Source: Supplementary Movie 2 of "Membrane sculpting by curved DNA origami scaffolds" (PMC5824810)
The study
The authors build DNA origami objects about 110 nm long, of different curvature, modelled on banana-shaped BAR domain proteins. They add them to giant unilamellar vesicles (GUVs, cell-sized artificial lipid vesicles; no cells are present) and test how scaffold curvature, membrane attachment and surface density relate to vesicle shape.

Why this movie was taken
It is one of a set comparing origami variants under the same osmotic trigger. Here DOPC GUVs were pre-incubated with Q3, a moderately curved 'quarter-circle' carrying three cholesteryl anchors on its concave face, so that this face binds the membrane. Red: membrane lipid dye (DOPE-Atto655). Green: origami (Atto488); overlap looks yellow. Single merged confocal view; GUVs were typically imaged at the equatorial plane. At t = 0 s buffer osmolarity is raised (about 10% in these assays) by adding glucose solution, to lower membrane tension. The printed clock runs from -89 to 139 s, about 3.9 s per frame if evenly spaced. Scale bar 10 µm. The origami concentration for this movie is not stated.

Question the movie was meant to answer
Does the shape of vesicles coated with concave-binding origami change after hyperosmotic stress, and if so how, when and where?

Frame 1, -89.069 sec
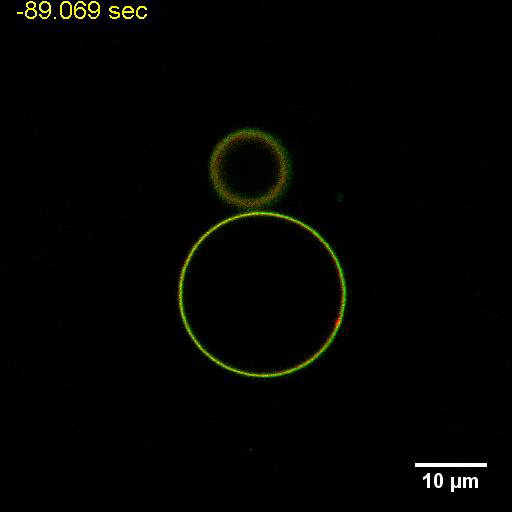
The system is a bare lipid membrane wearing a synthetic coat. DOPC vesicles enclose aqueous solution in a fluid bilayer, and Q3 origami sit on the outer surface, their cholesteryl anchors inserted so that the concave face meets the lipid. Each curved rod is about 110 nm long, so its preferred curvature is far tighter than that of a vesicle about 23 µm across, which is nearly flat at that scale. Like BAR proteins, bound rods could bend the membrane if their binding energy and crowding outweigh bending stiffness and tension. Tension is what the experiment will change: a 10% osmolarity rise should draw out roughly 9% of the volume, leaving about 6% spare membrane area to deform.

Now, 89 s before the trigger, the large vesicle is smoothly circular, so no excess area is visible and tension probably keeps it round despite its coat. Origami signal follows the lipid dye around the whole contour, showing broad coverage without large bare regions; individual rods and their orientation are unresolved. One small lipid-rich spot on its flank is probably attached lipid material. A neighbouring coated vesicle looks diffuse because it is cut away from its equator, so its true size is uncertain. No tubules or inward buds are visible in this plane.

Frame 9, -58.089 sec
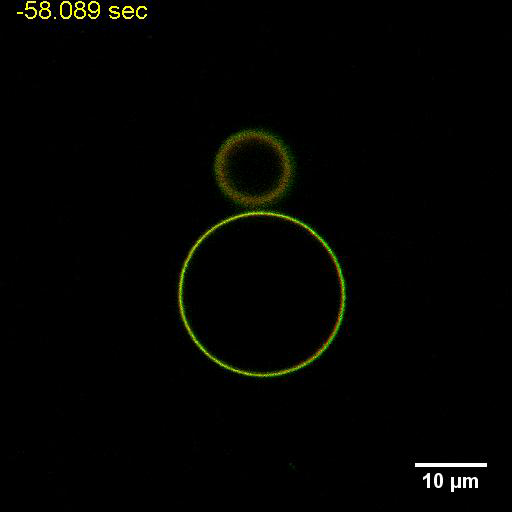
The coated membrane is holding its resting shape. Over these 31 s, still before the osmotic trigger, the large vesicle keeps the same diameter and smooth round contour, and its Q3 coat stays broadly continuous with no visible tubules, buds or origami patches. Binding of Q3 at this coverage is therefore not enough to bend the membrane visibly here, probably because tension makes pulling area into curved structures too costly. Low Q3 density could contribute, but the movie does not measure it.

The lipid-rich spot is mobile: it travels about 5 µm along the flank in 27 s, briefly missing early on and again now, probably because it leaves the optical section. Its motion supports a small aggregate or vesicle attached to the membrane. It may be diffusing in a fluid bilayer, but its steady direction would also fit slow flow or rotation of the whole vesicle, so it does not prove that the coated membrane is fluid.

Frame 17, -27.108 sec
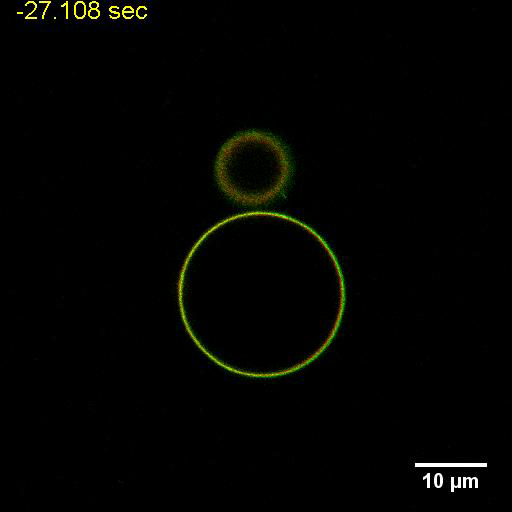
The coated vesicle stays at mechanical rest. Over another 31 s it remains a smooth circle about 23 µm across, with continuous Q3 signal and no visible tubules or inward buds, so any change after the trigger can be judged against a minute of stable baseline. On one side the origami signal lies just outside the lipid signal, but the two circles are simply displaced sideways by about 0.1 µm, so this is channel misalignment, not origami lifting off.

A second lipid-rich particle, about 1 µm across, appears on the opposite outer flank while the first is still in place at -50 and again at -31 s. It flickers in and out, moves about 2 µm along the contour, and is gone by -27 s; the first, meanwhile, creeps only 1-2 µm further and slows. Two particles moving independently fit small attached vesicles or aggregates diffusing along the membrane. The second is lipid-rich rather than origami-enriched, so it is probably not a Q3-made bud.

From -39 s a faint Q3-carrying speck comes and goes within about 2 µm of the neighbour's flank. It could be a drifting origami aggregate or a short protrusion already present there, so the neighbour's baseline is less certain.

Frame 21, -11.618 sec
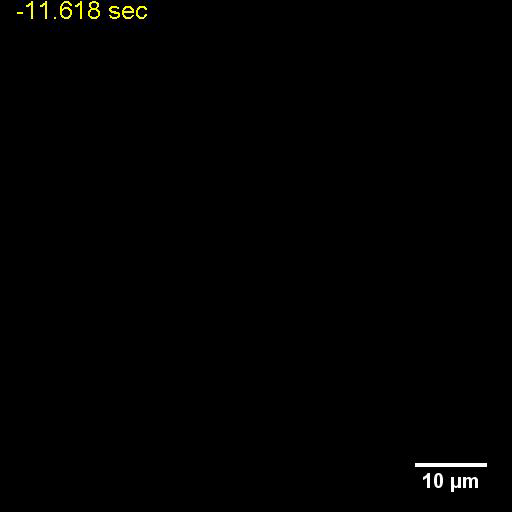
The coated vesicle keeps its resting shape up to the last readable moment, at -15.5 s: still a smooth circle about 23 µm across, with continuous Q3 signal and no visible tubules or inward buds. A faint lipid-rich spot is back on the outer flank at that time, near where the particle was seen before, which fits attached material passing through the optical section again.

By -11.6 s both vesicles, both dyes and even the background speckle have disappeared together within one frame. This is almost certainly a gap in the recording, probably to allow the glucose addition, and says nothing about the membrane. Rupture or drifting away would be unlikely to remove two separate vesicles and the noise at once, and origami detachment would leave the lipid dye. The vesicle's state is therefore unknown here, and the resting baseline effectively ends at -15.5 s; any shape change that begins during the gap could not be timed precisely.

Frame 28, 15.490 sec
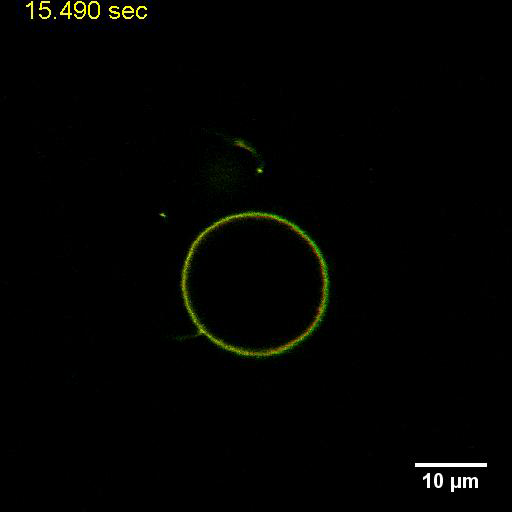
The coated membrane now has an outward tubule. When the recording returns 15.5 s after the trigger, a thin filament about 4 µm long extends into the medium from the flank of the large vesicle, carrying origami signal; its lipid is faint. Outward is the direction expected for Q3 bound by its concave face: as water leaves and tension falls, spare membrane could wrap into narrow tubes under the rods. The gap hides its birth, so a tether pulled by flow during glucose addition is also possible.

Beyond the vesicle, a curved strand and small spots carry both origami and lipid signal. They may be tubules weaving through the optical section, but drifting fragments or part of the neighbouring vesicle's edge would also fit.

The main contour is still round, with continuous Q3, but measures about 20 µm rather than 23. A 10% osmolarity rise predicts only about 3% loss of diameter. The section is partly off the equator here, since the contour is broadened and the neighbour faint. Yet in the study's companion movies, vesicles with non-binding Q0 or flat QR3 also end 14-16% narrower without comparable long tubules. Most of the loss is therefore probably a general response to deflation, stronger than the nominal shock predicts, rather than area drawn out by Q3.

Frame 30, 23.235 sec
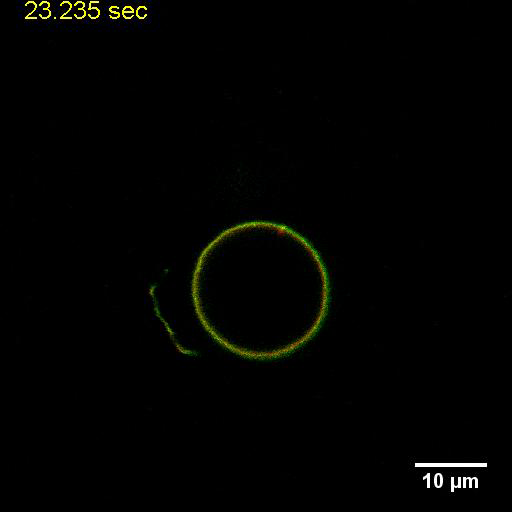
The coated vesicle is shedding spare area into long, flexible tubules while its body stays round. At 19.4 s one wavy strand beyond the vesicle spans about 13 µm, while a short stub still joins the flank beside a separate filament segment. By 23.2 s the far strand has left the plane and a filament of about 12 µm curls alongside the flank. Such rapid changes probably reflect bending through the thin optical section as well as growth, so growth rate cannot be read. Both lipid and Q3 are in the strands, supporting origami-coated membrane tubes; their varied curvature weakens the flow-pulled tether idea. The filament's root is now out of view, so detachment remains possible.

Meanwhile the contour narrows from about 20 to 19 µm without wrinkling. Its membrane looks thicker than before the gap and the neighbour has almost vanished, as when the section slides away from the equator, so this step is probably mostly a change of plane and cannot be read as water loss. A lipid-rich spot on the contour is probably attached material.

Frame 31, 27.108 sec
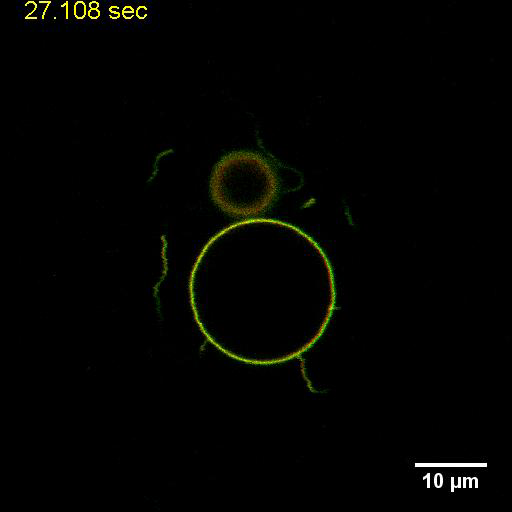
Outward tubulation now appears at several sites on the same coated membrane. A wavy tubule about 6 µm long is rooted on the large vesicle's flank, with two short stubs elsewhere on its contour. Visible roots make simple detached debris a poor explanation for these, and separate sites pointing different ways further weaken the single flow-pulled tether. All project into the medium, the side expected for concave-bound Q3, and the longer strands carry both lipid and origami.

The 12 µm strand beside the vesicle persists in a new shape, so it is flexible, but its attachment remains unseen. A faint loop and strand beside the neighbour suggest it may be tubulating too.

The contour is sharper and back to about 20 µm, and the neighbour has returned, so the earlier shrinkage to 19 µm was mostly focal drift, not water loss. That refocusing probably also reveals tubules already present, so their number gives no formation rate. The body remains round and continuously coated, without visible inward buds.

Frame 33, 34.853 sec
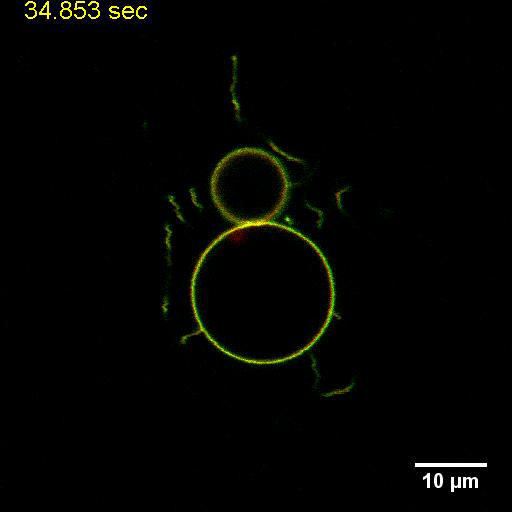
The neighbouring vesicle is tubulating too, so the response is not peculiar to one vesicle. At 31 s the loop and strand suspected earlier join into one continuous tubule rooted on its flank, roughly 22 µm long in this plane and carrying both lipid and Q3. If it were about 100 nm wide (a guess, since its width is unresolved), it would hold only about 7 µm² of membrane, some 2% of a vesicle about 10.6 µm across. The modest area freed by osmotic water loss could therefore supply such lengths.

By 34.9 s that tubule appears as separate pieces, probably undulating through the section rather than breaking. The large vesicle's lower tubule likewise traces about 10 µm, and a flank stub has gone from about 2 to 3.5 µm; growth or bending into plane could explain either.

Both bodies stay round. A blurred, lipid-rich spot just inside the large vesicle lacks visible Q3, so it is probably internal lipid material rather than a coated inward bud.

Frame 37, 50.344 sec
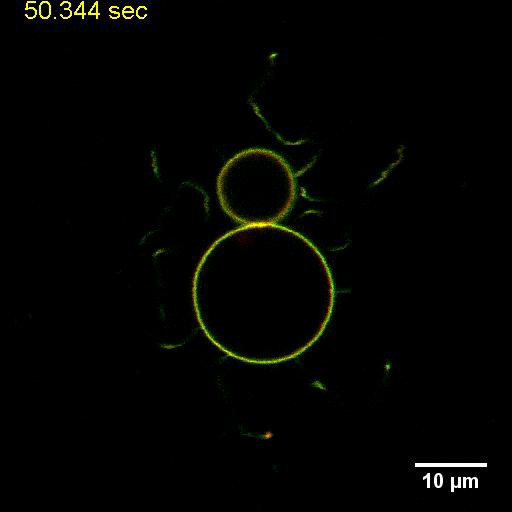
The coated membranes carry tubules that reach farther into the medium, without clearly making more of them. Segments with lipid and Q3 now lie on every side of the pair, the farthest about 15 µm from the neighbour's flank against roughly 13 µm before. The total length seen in the section, however, was already about 50 µm for the pair at 31 s and is 49-57 µm now, so tubules swinging outward explain the reach as well as growth does. The large body is still deflating slowly: in sharp focus it has narrowed by about 3% since 27 s, so membrane is still being freed.

The neighbour's long tubule was intact: at 42.6 s its pieces rejoined into one strand leading back to the flank, which supports undulation rather than breakage. An arch about 11 µm long appears on its other side and reaches its flank by 46.5 s.

On the large vesicle, a 2 µm tubule persists while its root shifts about 3 µm along the contour. Sliding through a fluid bilayer would allow this; slow vesicle rotation would too, though the contact with the neighbour does not shift the same way. Both bodies remain round and coated without inward buds, consistent with tubules taking up some of the slack.

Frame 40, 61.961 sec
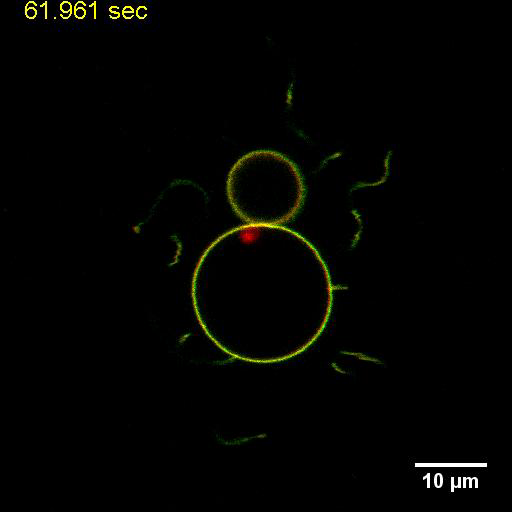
The coated vesicles now seem to be keeping their tubules rather than visibly making more. The neighbour's long tubule becomes nearly continuous at 58.1 s, about 22 µm in plane, then fragments again by 62 s. Its length matches the earlier trace and its reach is still about 15 µm, while another strand briefly lies about 17 µm from the neighbour's flank at 54.2 s. The large body has narrowed by only about 0.5% since 50 s, against 3% in the 23 s before, so water loss is slowing and tension may be approaching a new balance. Hidden out-of-plane tubule length keeps this tentative. The arch on the neighbour's other side now traces about 14 µm instead of 11, but bending into plane could explain that.

The large vesicle's 2 µm side tubule keeps nearly the same length and root, vanishing only at 54.2 s, while longer strands keep changing shape, as expected for flexible tubes buffeted by thermal motion or residual flow. Both bodies stay round and coated.

The internal lipid-rich spot brightens progressively beside the contact between the vesicles, still without visible Q3. It is probably lipid material inside the vesicle coming into focus. Its lack of Q3 argues against a simple inward bud of coated membrane but does not exclude one: lipid-rich spots poor in origami also appear along the inner edge of vesicles coated with flat QR3 after the same shock.

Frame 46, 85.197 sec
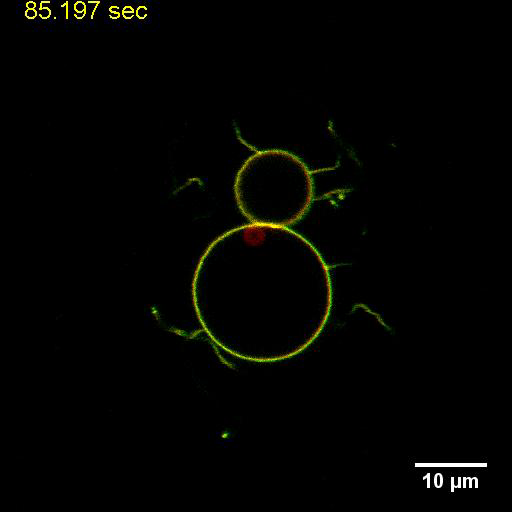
The coated vesicles are holding a fairly steady population of flexible outward tubules, with no clear sign of further growth. More roots are now visible: at 85 s the neighbour shows at least three tubules meeting or nearly meeting its contour. On the large vesicle, a strand about 11 µm long proves rooted at 77.5 s, so an apparently loose piece can belong to an attached tubule. Fewer long strands lie far out, but since lengths in plane fluctuate, this does not show retraction. The large body has stopped shrinking: after narrowing by about 4% since 27 s, it is constant from about 70 s on, so net water loss has probably ended.

A strand below the large vesicle becomes a compact spot and stays one, probably a tubule now crossing the section end-on, though a detached or collapsed piece could look alike. Both bodies stay round.

The internal lipid-rich spot resolves by 73.6 s into a hollow vesicle about 3 µm wide, more specific than the "lipid material" suggested earlier. It lacks visible Q3 and tubules. It may have been enclosed all along and shielded from origami by the outer bilayer, or have formed during deflation, since lipid-rich internal material also appears after the shock in companion movies with Q0 and QR3. Its origin and tension are unknown, so it says little about whether tubulation needs the coat.

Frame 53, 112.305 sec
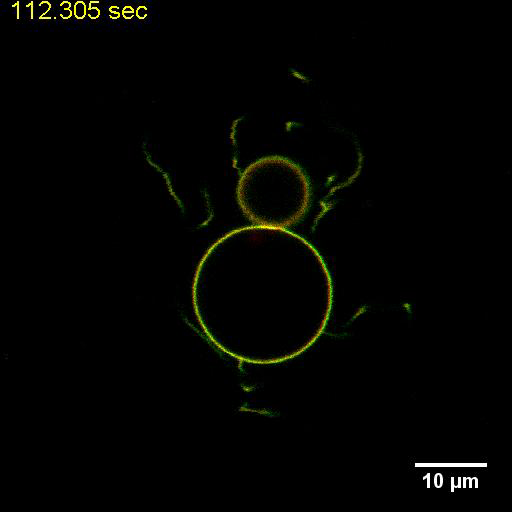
The coated vesicles are keeping their tubules about 110 s after the trigger, with no clear growth, retraction or coalescence back into the bodies. Strands carrying lipid and Q3 still reach up to about 15 µm in plane, and the long ones reshape between frames while bodies stay round, as expected once water loss has largely ended and bound rods hold the tubes.

One tubule on the neighbour stays traceable, and its root travels about 3.5 µm down the contour. Roots on the opposite flank shift slightly the same way, which simple in-plane rotation would not produce; sliding through a fluid bilayer fits better, though identities there are uncertain and a tilting vesicle could mimic it.

The compact spot below the large vesicle gives way to a 5 µm strand, aligned with fragments leading to a stub on the flank. This favours an attached tubule crossing the section over detached debris. The neighbour's blurring and slight shrinkage, with the internal vesicle fading, probably reflect their movement out of focus.

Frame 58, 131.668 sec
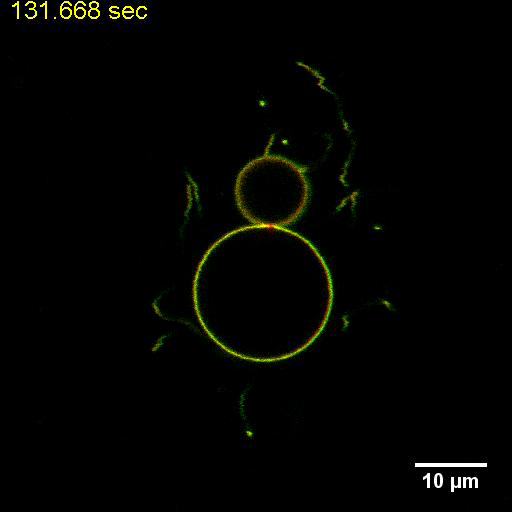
The coated membranes remain at a plateau: individual tubules move a great deal, but none clearly grows, retracts or merges back. Beyond the neighbour, a tubule traces about 22 µm at 120 s, then breaks into pieces and returns as a nearly continuous strand of about 20 µm. This again points to undulation through the optical section rather than scission. Its length resembles that of the long tubule seen earlier, but the link between them was lost when the strands fragmented, so it may be another.

The neighbour's traceable root now reverses, climbing roughly 4 µm to the top of the contour. Such back-and-forth motion weakens steady rotation and fits a tube base wandering in a fluid bilayer, though rocking of the vesicle remains possible. Tubes made by I-BAR proteins behave comparably: they move freely at lower protein density but are immobile at high density (PMC4956757).

Below the large vesicle, a strand of about 10 µm reaches almost to the contour by 124–128 s, strengthening the case for attachment. A flank tubule that lay along the body now projects outward. Both bodies stay round and coated, near 19 and 10 µm, so the tubes probably still hold spare area. The lipid-rich spot at their contact is unidentified.

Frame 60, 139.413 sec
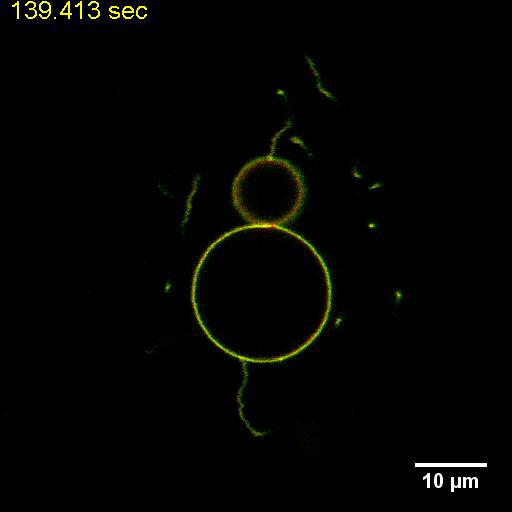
The coated membranes end the recording still tubulated, 139 s after the trigger. The strand below the large vesicle is now continuous from a root on its contour to a curled tip, about 12 µm in plane, and stays so for two frames. This settles its attachment, doubted since it looked like a compact spot. The neighbour's top tubule goes from about 3 to 6 µm within 4 s and then holds; since its outer strand meanwhile breaks into pieces and several flank strands shrink to spots, bending through the section explains these changes better than growth or scission.

Both bodies remain round, near 19 and 10 µm, continuously coated and without visible inward buds. Overall, the movie shows lasting outward tubulation first seen after the osmotic trigger, as expected if concave-bound Q3 stabilizes tubes once tension falls. Without uncoated vesicles here, it cannot alone prove that Q3 is required, and the recording gap hides the onset.

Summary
Each DOPC vesicle is a fluid bilayer coated by Q3 rods, whose cholesteryl anchors hold their concave faces against the lipid. From -89 to -15.5 s the large vesicle stayed round and free of visible tubules, probably because tension outweighed the rods' tendency to bend it; a faint Q3 speck beside the neighbour makes that baseline less certain. The recording is blank around the trigger, so the response itself starts unseen. At 15.5 s a thin filament already projected from the large vesicle. Wavy strands carrying lipid and Q3 became clear by 19–27 s, with several roots on the large vesicle, and by 31 s one was rooted on the neighbour. As water leaves, tension should fall and free membrane for the rods to wrap into narrow outward tubes. Tubule length seen in the section reached about 50 µm by 31 s and then fluctuated without a sustained trend; reach peaked near 15–17 µm at 50–54 s. The large body narrowed a further 4% from 27 s to about 70 s, then stayed constant. Until 139 s the tubules undulated and their roots moved, without clear retraction or merging, while both bodies stayed round and coated.

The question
Yes: both coated vesicles carried outward tubules after the shock and kept round bodies. The movie answers what and where clearly: the smooth contour at -89 s contrasts with rooted, Q3-carrying tubules at 34.9, 85.2 and 139.4 s, at several sites and always toward the outside, with no inward coated buds in this plane. It answers when only partly, because onset falls between -15.5 and 15.5 s, across the blank interval. Growth rate is also unreadable, since tubules move through the optical section. Persistence to 139 s is clear. This movie alone cannot assign the cause to concave Q3, but its companions help: vesicles with non-binding Q0 or flat QR3 shrink and stay round without comparable long tubules, and those with convex QI3 become crumpled and dented. Together they support a role for membrane-bound concave curvature, though each companion movie shows only one or two vesicles.

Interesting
First, the large vesicle narrowed from 22.6 to 18.9 µm, about 30% of its area, far more than a 10% osmolarity rise predicts. Q0 and QR3 vesicles lose a similar 26 and 29% without comparable tubules, so shrinkage and tubulation are separable: the shock frees membrane, and the coat may decide where it goes. Confidence is high that the loss is not special to Q3, low on what sets its size. Measuring chamber osmolarity with z-stacks would test this.

Second, a vesicle inside the large one, first seen as a blur after the shock and resolved by 73.6 s, lacked visible Q3. It could be an enclosed, uncoated vesicle or membrane internalized during deflation, since lipid-rich internal material also appears after the shock with Q0 and QR3. Confidence in either is low. Z-stacks through the blank interval would decide.

Third, tubules bent within a few micrometres and one root moved back and forth, suggesting flexible tubes rather than a rigid Q3 lattice. I-BAR tubes offer a comparison: their persistence length is about 4 µm, and they lose mobility at high protein density (PMC4956757). Confidence is moderate, since vesicle rocking could mimic root motion. Photobleaching Q3 and lipid on tubules, with fluctuation analysis, would test it.

